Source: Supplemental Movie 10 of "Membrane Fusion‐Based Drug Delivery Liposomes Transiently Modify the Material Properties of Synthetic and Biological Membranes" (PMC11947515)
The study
The authors mix positively charged liposomes, designed to deliver cargo by fusing with membranes, with giant model vesicles and with living human embryonic kidney (HEK) cells. They test how charge, helper lipids and a coating of serum proteins affect the interaction, and what happens to the target membrane.

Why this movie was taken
It is part of the tests of serum-coated liposomes. Living HEK cells were incubated with DOTAP:DOPE:DOPC liposomes (20:50:30 mole fraction, 500 µM total lipid) that had first been kept in 10x diluted serum. Left panel, red: sulforhodamine B (SRB, 10 µM), a water-soluble dye in the outside medium, used as a marker of membrane leakage. Right panel, cyan: Atto647-DOPE, a lipid dye in the liposome membranes (0.5 mol%). The panels show the same confocal field. Printed clock 0 to 98 s, 50 frames, so about 2 s per frame; time since liposome addition is not stated. No scale bar. The file number does not match the movie number, and Movies 2 and 11 use the same colours with MVL5 liposomes, so the exact liposome is not fully certain.

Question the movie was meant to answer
Where are the liposome lipid and the outside dye found relative to the cells, and does either distribution change over time?

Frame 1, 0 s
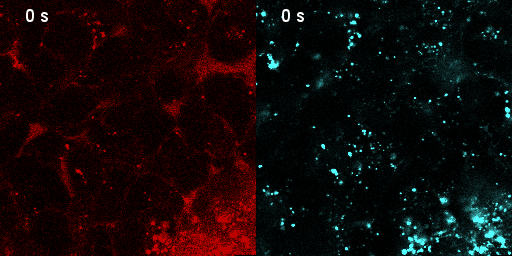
A packed layer of living HEK cells faces cationic liposomes, and most cells still have an intact plasma membrane. SRB is water-soluble and crosses intact bilayers poorly, so it fills the wedge-shaped clefts between neighbours and leaves the cell bodies dark.

DOTAP gives the liposomes positive charge, which attracts them to the negatively charged cell surface. DOPE favours the curved lipid intermediates of fusion. Full fusion should let Atto647-DOPE spread along the plasma membrane, whereas docking or endocytosis should keep it in spots. In other fusogenic liposomes, adsorbed serum proteins hinder close contact and shift uptake toward endocytosis [PMC11106281].

Here Atto647-DOPE sits mainly in discrete puncta and clumps, with a few hazy patches and a faint line along one cell's edge at the broad upper cleft. Other cells show no clear continuous outline, so widespread fusion is not evident. One plane cannot separate surface-bound particles from endosomes. Several puncta also carry SRB, which could be medium taken up with liposomes or dye bound to cationic lipid. Simple bleed-through is unlikely, because some bright lipid puncta lack SRB and SRB-filled clefts show little lipid signal.

One corner differs: SRB is strong over a broad area crowded with liposome clumps. This could be a permeabilised cell or a pocket of medium holding aggregates. The coming frames test whether SRB enters dark cells or lipid spreads from the puncta.

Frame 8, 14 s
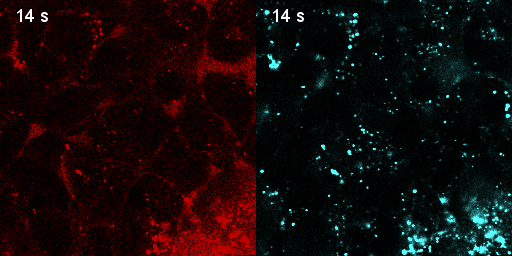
The plasma membranes of most cells still keep SRB out: over 14 s no dark cell fills with dye, so there is no sign of new large-scale leakage. Along the arched border of a cell beside the SRB-rich corner, a thin curved line of SRB becomes slightly clearer, strongest at about 12 s, while the cell interior stays dark. This is probably medium in a narrow cleft, made clearer by a small cell movement or focus shift.

Liposome lipid stays mostly in puncta. Small clusters rearrange locally without dispersing, as expected for tethered particles or endosomes jostling in the cytoplasm. The faint Atto647-DOPE line along one cell's edge at the broad upper cleft is unchanged. It could be limited lipid transfer or unresolved docked liposomes.

The SRB-rich corner keeps a smooth, cell-like upper border, which favours an already permeabilised cell but does not exclude a pocket of medium. Any further filling is within noise.

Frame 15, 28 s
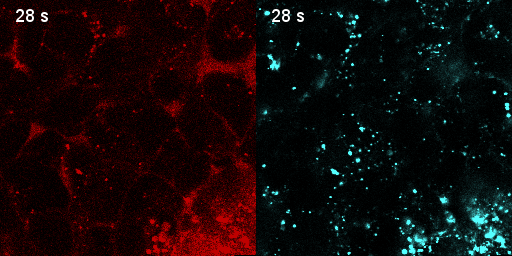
The plasma membranes of the dark cells still exclude SRB, and no new leakage appears by 28 s. The arched SRB line near the bright corner eases back toward its starting strength but remains visible. Beside a small round cell near the broad upper cleft, another SRB line becomes about twice as distinct from roughly 20 s, yet that cell stays dark. Both fit medium in narrow clefts shifting relative to the focal plane; dye that entered a cell should accumulate inside it. The SRB-rich corner shows no clear change.

The liposomes remain mostly separate, and those in the central cluster shift by short steps, as expected for tethered particles or endosomes. One candidate for lipid transfer stands out near the elongated hazy patch between the upper-left cells: a compact Atto647-DOPE spot that had been brightening since the start peaks at 20–24 s, dims at 26 s, and by 28 s only a faint, elongated streak remains there. A fusing liposome could spread its lipid this way. However, faint haze already lay there, and two nearby puncta dimmed and vanished without leaving a streak, so the spot may simply have passed through the focal plane. SRB shows no obvious accompanying entry into the adjacent cells.

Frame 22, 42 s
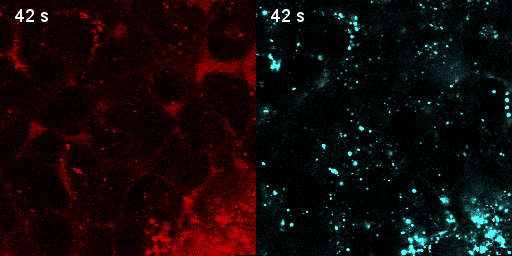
The dark cells keep their plasma membranes sealed to SRB through 42 s: dye stays in the clefts, and the SRB-rich corner shows no clear further filling. Whatever liposome contact is occurring, it opens no detectable large leak on this timescale.

The streak left at the candidate fusion site between the upper-left cells does not simply fade: a weak compact spot returns on it at 38–40 s and is gone again at 42 s. Lipid already diluted into a membrane should not regather, so a particle moving in and out of focus explains this better. The neighbouring larger hazy patch keeps nearly the same place and shape. Freely mobile lipid newly delivered to a plasma membrane should disperse within seconds, so this patch is more likely out-of-focus liposomes, or already labelled membrane lying nearly parallel to the imaging plane, than a fresh fusion event.

Most other liposome lipid remains punctate. Beside the broad upper cleft, a tight group of puncta separates into a row of about four, probably particles or endosomes shifting along a cell margin. The faint lipid line nearby persists without a clear change in strength.

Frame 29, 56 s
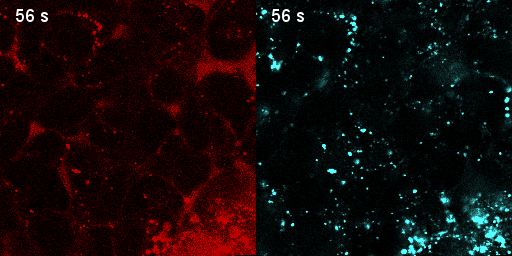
The plasma membranes of the dark cells still hold SRB out at 56 s. The SRB line along the cleft against the bright corner is clearer than at the start, with a brief peak near 48–50 s, but the neighbouring cell stays dark, so this still fits medium in a narrow gap rather than leakage.

The candidate fusion site now looks weaker. From about 52 s a compact Atto647-DOPE spot lies on the fading streak and persists, so particles are probably moving through focus there, although a different liposome could have arrived. Nearby, another punctum drifts and dims at 50–52 s without labelling the membrane around it. In the central group, one sharp punctum softens into a small halo from about 46 s that does not widen further, which fits a particle leaving focus better than spreading lipid.

An elongated central clump turns over several seconds, and its SRB signal turns with it, so it behaves as one tethered or endosomal particle. SRB really bound to or enclosed with the lipid fits this match better than bleed-through, since other bright liposome puncta carry almost none. Liposome lipid remains mostly punctate.

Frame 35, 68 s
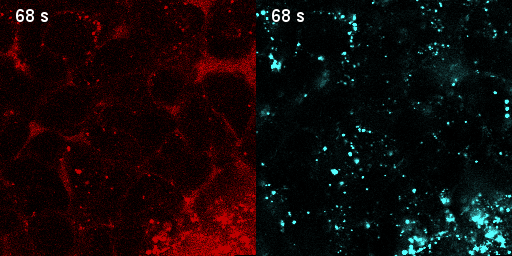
The plasma membranes of the dark cells remain a barrier to SRB at 68 s. The narrow SRB line beside the bright corner is still present, yet the cells on either side have not filled, so medium in a cleft remains the best reading. The permeabilised-looking corner shows no clear further filling.

Liposome particles keep rearranging as units. From about 56 s a bright Atto647-DOPE punctum leaves the string along the margin of the round upper-left cell and edges round that margin, staying compact. In the central group, the punctum that had softened into a halo is bright and sharp again by 58–60 s, so it had gone out of focus rather than lost its lipid.

At the candidate fusion site, the compact spot has now held its place from about 52 to 68 s without spreading. Its lipid is probably still confined to a particle, which suggests a docked or endosomal liposome rather than one that has merged fully with the plasma membrane. The nearby hazy patch also stays put.

The elongated central clump looks more compact by 68 s, and its SRB signal changes with it, most simply because the same particle turned further. Beside the broad upper cleft, three puncta of the row remain in line while the uppermost is lost, probably by leaving focus.

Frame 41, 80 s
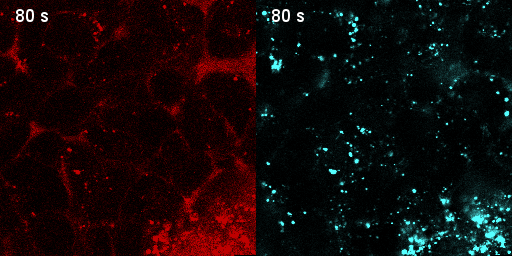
The dark cells' plasma membranes still exclude SRB at 80 s, and the permeabilised-looking corner shows no clear further filling. The SRB line against that corner is sharper from about 72 s, again without the neighbouring cell filling.

One local change stands out. Just inside the dark cell bordering the broad upper cleft, an Atto647-DOPE punctum appears beside the lipid-lined cell edge at about 74 s, and SRB is clear at the same spot from 76 s to 80 s, while the surrounding cytoplasm stays dark. A particle carrying liposome lipid and medium dye together is what co-uptake would deliver, and a leak should instead give diffuse filling. The frames do not show it pinching from the membrane, so a surface-bound particle moving into focus is equally possible.

Along that cell's margin, the row of three liposome puncta becomes two as the middle one closes on the lowest at about 76–78 s. They could be clustering or merely overlapping; membrane fusion between them is not resolved. The punctum that left the string on the round upper-left cell keeps moving around its margin, still compact.

The central clump looks elongated again, with matching SRB signal, supporting turning rather than lasting compaction. At the candidate fusion site, the compact Atto647-DOPE spot remains without spreading, so its lipid still appears particle-bound.

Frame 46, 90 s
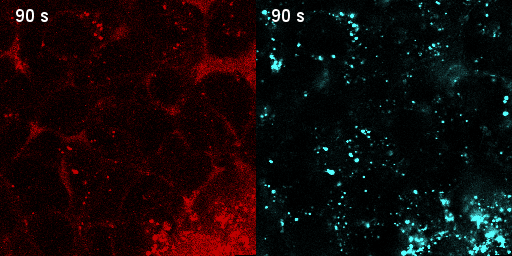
The plasma membranes of the dark cells are still holding SRB out at 90 s. Inside the cell below the broad upper cleft, the particle beside its edge fades in both signals, mostly by 86–90 s, and the cytoplasm around it stays dark. Joint loss of lipid and SRB supports one particle or endosome leaving focus; neither a leak nor spreading lipid is seen. The narrow SRB line beside the bright corner stays sharp, again without filling the cells on either side.

The liposomes keep moving as separate particles. In that same upper cell, a punctum that had stayed near its place away from the margin row travels to the row's upper member at about 80–86 s and overlaps it through 90 s; contact does not make their lipid visibly spread. In the lower-left cell layer, one punctum resolves into two close neighbours from about 84 s, probably two particles that had overlapped. The central clump creeps a short way, and its SRB signal moves with it.

The elongated hazy Atto647-DOPE patch between the upper-left cells dims by roughly a tenth by 88–90 s. Slow lipid dispersal could do this, but a focus shift is at least as likely because no adjacent cell outline gains label.

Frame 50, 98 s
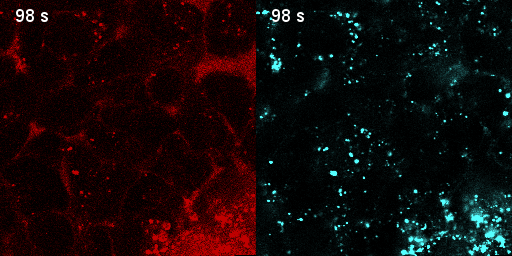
The dark cells' plasma membranes still exclude SRB at 98 s. The narrow line beside the bright corner remains a cleft signal, and the corner itself shows no clear further filling.

The elongated Atto647-DOPE patch between the upper-left cells recovers slightly from 92 s, so a focus shift probably explains part of its dip. It is still about 15% fainter than at the start, which slow dispersal or slow focus drift could both produce; haze near the broad upper cleft has brightened slightly over the same time, which favours drift. The punctum that overlapped a margin particle in the cell below that cleft moves off again at 94–98 s, still compact, so the two had met without merging. Below the central clump, a blurred punctum brightens by 94 s and looks double by 98 s, as expected for close particles entering focus and separating. The clump stops creeping, shifts back at 98 s and looks more compact, so its lipid stays together.

Over the 98 s, most liposome lipid remains particle-bound, with no clear new continuous membrane labelling and no new large-scale leakage. Docking or endocytosis fits better than widespread full fusion, probably helped by the serum coating. Earlier fusion, small leaks, and when the corner became SRB-rich remain unresolved.

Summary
HEK cells meet liposomes whose DOTAP attracts them to the negatively charged cell surface and whose DOPE favours membrane fusion. Adsorbed serum proteins probably weaken close contact. SRB reports leakage because intact membranes largely exclude it, while Atto647-DOPE should spread along the plasma membrane after full fusion.

From 0 to 98 s, most cells kept SRB in the clefts and their interiors dark: sampled interiors stayed at about 10–17% of the signal in the broad cleft. SRB lines beside the bright corner and a small round cell became gradually sharper, without either cell filling. The corner was SRB-rich from the start and showed no clear further filling.

Liposome lipid stayed mainly in puncta that moved, met, parted or changed focus. One candidate fusion event left a streak at 28 s, but a compact spot returned briefly at 38–40 s and lastingly from about 52 s. At 74–80 s a particle carrying both lipid and SRB appeared at the inner edge of a dark cell, then faded in both signals. Docking or endocytosis therefore fits better than widespread full fusion.

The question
The movie answers this partly. Atto647-DOPE lies mostly in discrete puncta at cell margins and over cell bodies, densest in the SRB-rich corner. A faint lipid line follows one cell's edge beside the broad upper cleft throughout. SRB occupies the clefts, the corner and some puncta: about a third of lipid puncta outside the corner carry SRB, and nearly two thirds of the brightest quarter. Neither overall distribution changes clearly; the local changes fit particle movement and focus shifts. The authors describe liposomes and SRB as co-internalised; the shared puncta fit that, but uptake itself is not seen. The movie cannot tell surface-bound liposomes from endosomes, exclude small leaks or earlier fusion, or show when the corner filled. Without a matched uncoated control, serum's role cannot be tested, and the liposome's identity is not fully certain.

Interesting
1. The deeper part of the corner is brighter in SRB than the broad upper cleft, by about a tenth even where few clumps lie, while its rim is dimmer. A permeabilised cell whose contents, or bound cationic lipid, retain dye could explain this; so could a pocket of medium with aggregates. The authors' untreated cells also include an object brighter than the medium, probably a dead cell, so liposomes need not be the cause. Confidence in permeabilisation is moderate. Z-stacks, a dead-cell dye and imaging from before liposome addition would test it.

2. SRB accompanies some puncta, including the turning central clump, but is almost absent at other bright ones. Unequal dye binding or medium uptake could do this, and simple bleed-through would not easily explain it. Confidence is moderate. Single-dye controls, SRB washout and endosome markers would help.

3. Puncta line the margin of the round upper-left cell, yet no clear continuous outline appears, and one bright punctum left the string and travelled along that margin from about 56 to 86 s without dispersing. Many liposomes may be arrested at docking, or lie in endosomes near the cell edge. Confidence in the pattern is moderate, in its cause low. A plasma-membrane marker, an endocytosis block and a lipid-dequenching assay could separate these.

